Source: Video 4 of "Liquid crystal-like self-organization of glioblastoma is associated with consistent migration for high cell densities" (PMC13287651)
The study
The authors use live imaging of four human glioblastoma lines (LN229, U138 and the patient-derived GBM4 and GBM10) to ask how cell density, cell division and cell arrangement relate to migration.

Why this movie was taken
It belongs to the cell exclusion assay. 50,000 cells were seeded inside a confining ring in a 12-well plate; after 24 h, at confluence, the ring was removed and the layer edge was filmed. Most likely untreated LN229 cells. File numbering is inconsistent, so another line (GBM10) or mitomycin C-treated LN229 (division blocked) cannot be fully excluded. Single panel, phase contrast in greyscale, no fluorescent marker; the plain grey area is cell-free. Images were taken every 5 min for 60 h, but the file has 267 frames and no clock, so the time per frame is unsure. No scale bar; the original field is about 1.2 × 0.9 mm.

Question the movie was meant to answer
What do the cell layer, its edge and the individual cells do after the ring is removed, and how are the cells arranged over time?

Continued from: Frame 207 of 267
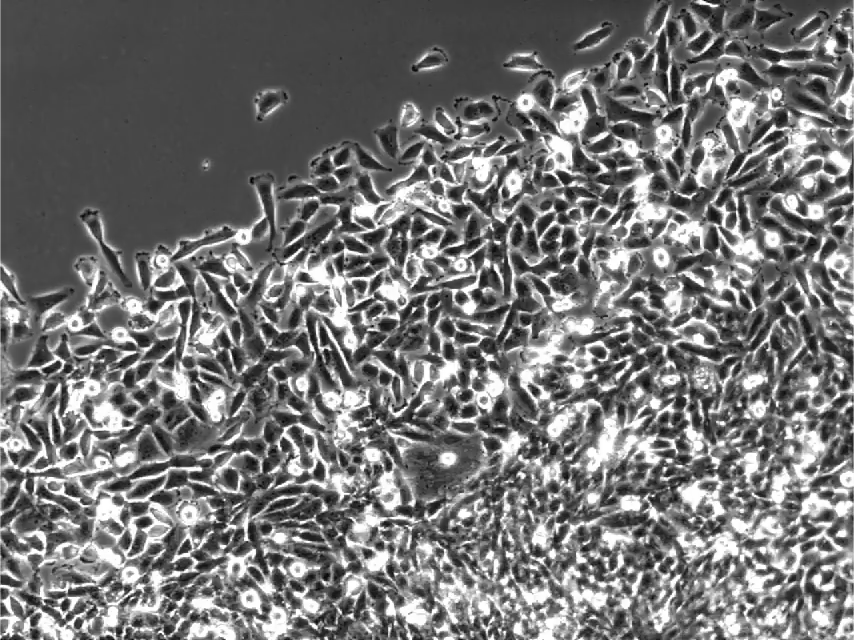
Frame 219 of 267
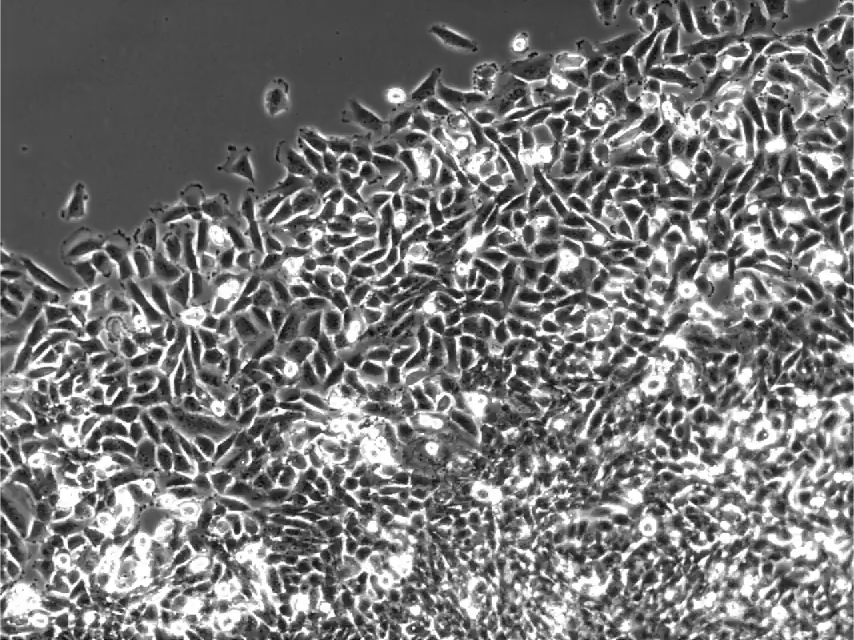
The near flank and centre now advance about equally, by roughly 40–70 µm, and the stretch beyond the centre somewhat less. The two near-flank columns break their links to the sheet. In the first, the thinning waist snaps: the outer cell becomes a compact triangle and its partner draws back into the margin, so sister cells that had crawled joined together finally part. The second swings along the edge, stays joined to a cell behind it, then separates as a ruffled individual. Attachment to followers therefore had probably been holding the leaders back. Release brings little extra distance, as the margin closes in on both. The older pioneer changes shape but hardly moves; the spindle beyond it crawls about 45 µm, then slows while staying elongated.

A neighbouring spindle rounds up and becomes a doublet, probably by mitosis, though its daughters cannot be followed securely.

Behind the front, spindle bundles on the far flank give way to polygonal cells, with short, differently oriented streams soon forming among them. A gap opens beside rounded cells and mostly refills. Crowding and renewed contact guidance probably compete here, keeping order local. The very large granular cell is partly hidden again; no division is evident.

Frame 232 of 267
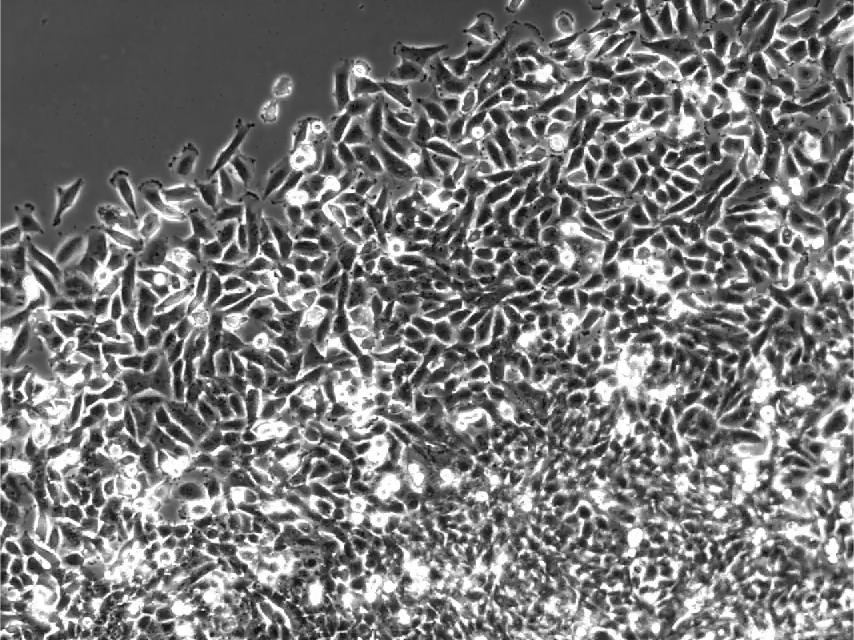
Division now acts at the very tip of the spread. The old central pioneer, almost stationary, rounds up brightly, forms a tight doublet and ends as two bodies still close together and not yet spread. Its earlier compactions led to no visible division, but this one very probably is mitosis, which would pause crawling because a rounded cell gives up most of its adhesion.

The central margin gains roughly 40–60 µm and is drawing level with it, while the elongated spindle on its far side slows further and is no longer clearly ahead. The near flank gains about 30–50 µm and loosens into outward-pointing spindles, yet its two released cells barely advance, so elongation alone does not mean fast escape.

Deeper in the near flank, the radial array breaks up into parallel spindles, then a different fan forms and loosens. A small gap fills and the bright cluster beside it thins as spread cells occupy the area. A second broad, flat cell with a prominent nucleus becomes exposed there.

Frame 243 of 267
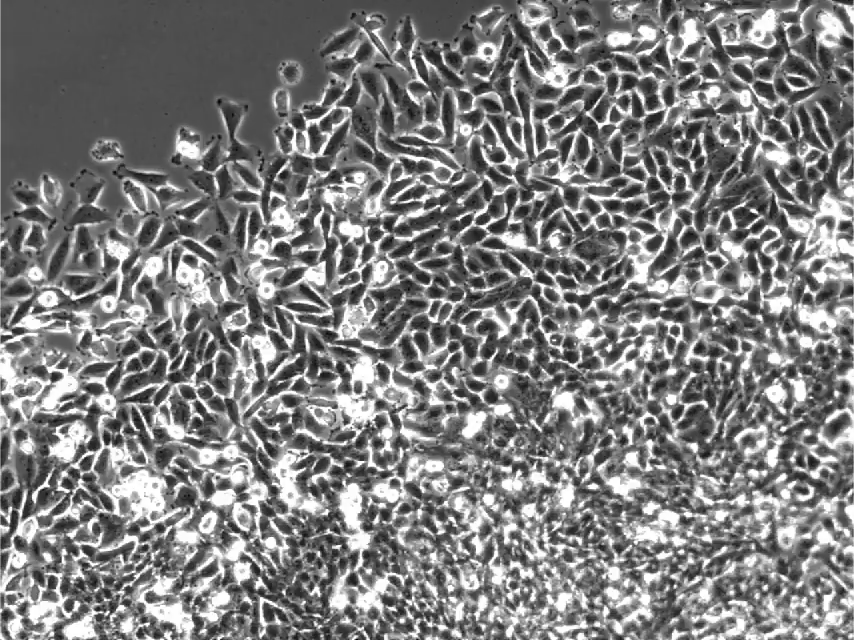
The sheet now reaches the dividing pioneer by filling in behind it. Its two bodies stay paired for nearly the whole interval, shifting only about 20 µm. They respread at different speeds: the outer one already darkens and flattens into a disc with a ruffled rim within the first third, whereas the inner one stays small and bright until late, then elongates as it meets the advancing margin. Adhesion is probably rebuilding slowly after mitosis, since both change toward a spread shape, though neither crawls yet.

The central front gains about 40–60 µm beside them and the near flank about 25–40 µm. One released near-flank cell crawls roughly 55 µm as a ruffled individual, so its earlier stall was only a pause. A neighbouring spindle contracts to a compact fan, then stretches outward again with its rear at the sheet, suggesting cycles of protrusion and retraction.

Behind the centre, polygonal cells give way to outward-pointing spindles, with a more edge-parallel stream deeper. On the near flank, the fan is lost among compact cells before spindles converge on a new point, so even defect-like order is short-lived. The interior gap reopens, then partly refills.

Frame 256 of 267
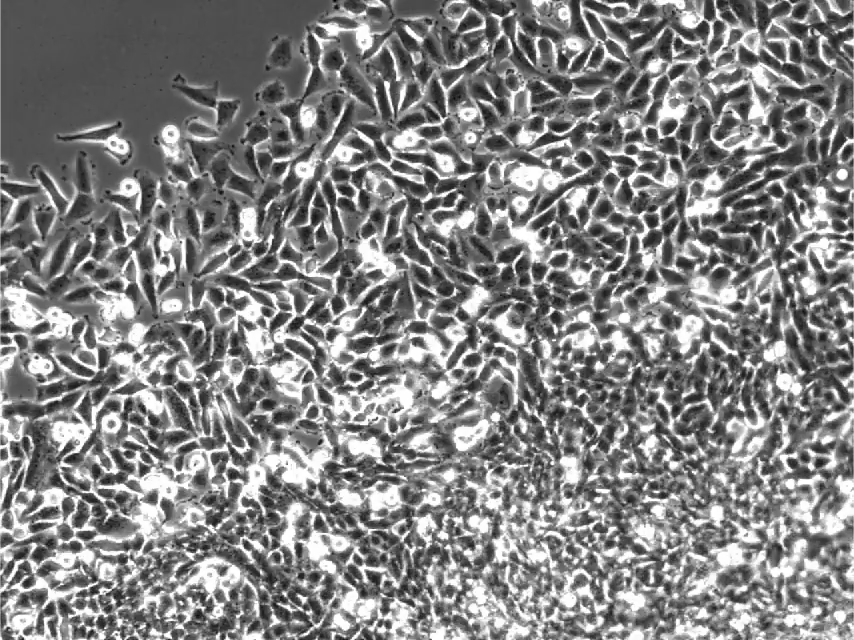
The dividing pioneer's daughters now regain full adhesion, because the outer body becomes a polarised cell with a fan-shaped front within the first third of the interval and drifts about 25 µm outward. The inner one spreads into the ruffled cell now close to the margin.

On the near flank, the released leader twice shrinks to a compact, brighter shape, yet respreads each time and ends as a long spindle lying along the edge. No division is seen, so brief rounding alone does not mean mitosis. A round body beside a neighbouring spindle becomes a bright doublet, moves out with that spindle and comes to lie against the leader. It may be a mitotic pair, but it stays bright for many frames, so dead cells carried on a crawling neighbour are also possible. Farther along, a stretched cell broadens its fan and swings about 50 µm outward and along the edge, still tied by its tail to the cell behind. The margin itself gains only about 35 µm.

Deeper in the near flank, spindles pack into an oblique stream, then shorten into compact cells. The gap beside them widens around rounded cells and partly refills, while another opens nearby. Rounding and cell withdrawal probably create such space, showing again that cohesion is weak and order transient.

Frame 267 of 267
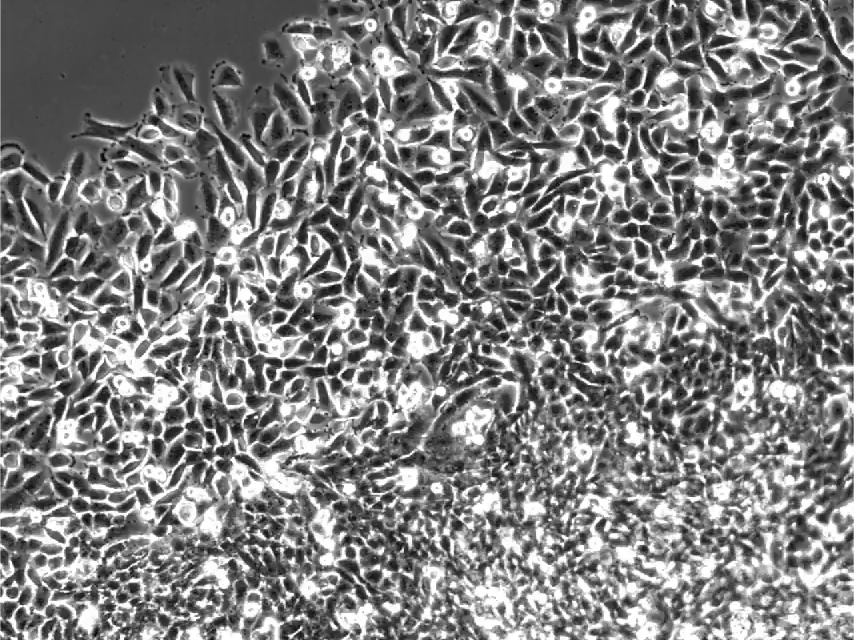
The movie ends with the sheet absorbing its leaders again. On the near flank, the long spindle beside the doublet keeps its outward tip but makes no net advance. The doublet loses its bright, rounded form during the interval, probably by respreading, and outward-pointing cells fill in behind by roughly 20–35 µm. The stretched runner parts from the cell behind it but then stalls, and the far daughter of the divided pioneer barely moves, so fast crawling is again brief.

At the central margin, several neighbours round up almost together and at least two become doublets, so division clusters at the edge here; some then flatten, though not every fate can be followed. A pocket opens beside them.

Deeper in the near flank, both gaps close early as compact polygonal cells replace the oblique stream, leaving only short, differently oriented bundles. The very large granular cell is broadly exposed and undivided, still carrying its round bodies.

Overall, the population spreads as a loose, continually dividing sheet. Crowding and weak cohesion probably keep its alignment local and temporary.

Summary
Removing the ring gives confluent glioblastoma cells free space. Margin cells crawl with ruffled lamellipodia, while division keeps adding cells. Times are frame numbers; 267 frames would span 60 h at about 13.5 min each, or 22 h at 5 min. Isolated front cells stay round for about two to four frames before pairing; control human kidney cells took 30–100 min from metaphase to telophase (PMC3071733), so the longer spacing is more plausible.

The sheet starts packed, with many margin cells lying along the edge (frame 1), then spreads as a mostly connected layer (35). Its front loosens into individuals around 103, and by 133 cells behind have caught up. Local alignment is highest around 50–100; streams then repeatedly form, bend and break. A cell-free seam behind the front opens around 163 and is almost shut by 207. Leaders crawl in short runs, often joined to a follower, and several divide (127–130, 152–157, 185–192, 226–232). By 267 the margin has advanced roughly 0.6 mm where it can still be measured, and dense, mostly compact cells fill the field. Protrusion, proliferation and crowding probably drive the spread together, with weak cohesion keeping it loose.

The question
Partly answered. After ring removal, the layer expands outward as a loose collective (1, 35, 133, 267). Its edge alternates between connected stretches, clumps and brief escapes, which the sheet mostly reabsorbs (103–133, 219–267). Individual cells ruffle, stretch, stall, turn and divide; the clearest division is at 185–192.

Arrangement begins packed with little alignment, becomes regionally aligned by about 50–100, then on the whole declines to short bundles, fans and polygonal packing. Order therefore does not build up over time, matching the authors' description of LN229 as showing no self-organization. Visible division argues against mitomycin C. A companion exclusion movie of the same length, with larger cells and far fewer rounded ones through its first half, may be the division-blocked counterpart, though the file numbering does not settle this. Its layer covered ground at least as fast early on, which would mean that crawling, more than division, drives the early spread. This one unlabelled movie cannot show whether density or alignment causes consistent migration, or confirm the cell line.

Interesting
1. A very large granular cell, flat from about frame 20, stays near one place while neighbours stream past. It rounds up at 142–147, breaks into a cluster, and flattens again as one cell by about 160, still carried to the end. Multipolar mitosis with failed cytokinesis is likely, though neighbours crowd the view at 154–157 and ploidy is unknown. It may also act as an obstacle that bends streams. Nuclear and membrane reporters, DNA content and ablation would test this.

2. Leaders often lose their lead in two ways: they round up and divide (127–130, 226–232), or stay tied end to end to a sister or follower until the link breaks (158–170, 186–210). Division may limit escape by interrupting adhesion and by leaving sisters attached. The interruption is clear, but its effect on dispersal is a guess. FUCCI tracking, comparing leaders with and without division and using mitomycin C as a control, would test it.

3. Deep cells become very small and crowded, with many bright, rounded bodies (185–267), while cells nearer the front remain broader. They may be piling into layers or being extruded, so migration relieves crowding mainly near the edge. Compaction is clear; layering and extrusion are moderately to weakly supported, because phase halos hide depth. Confocal stacks with nuclear and death markers would distinguish them.

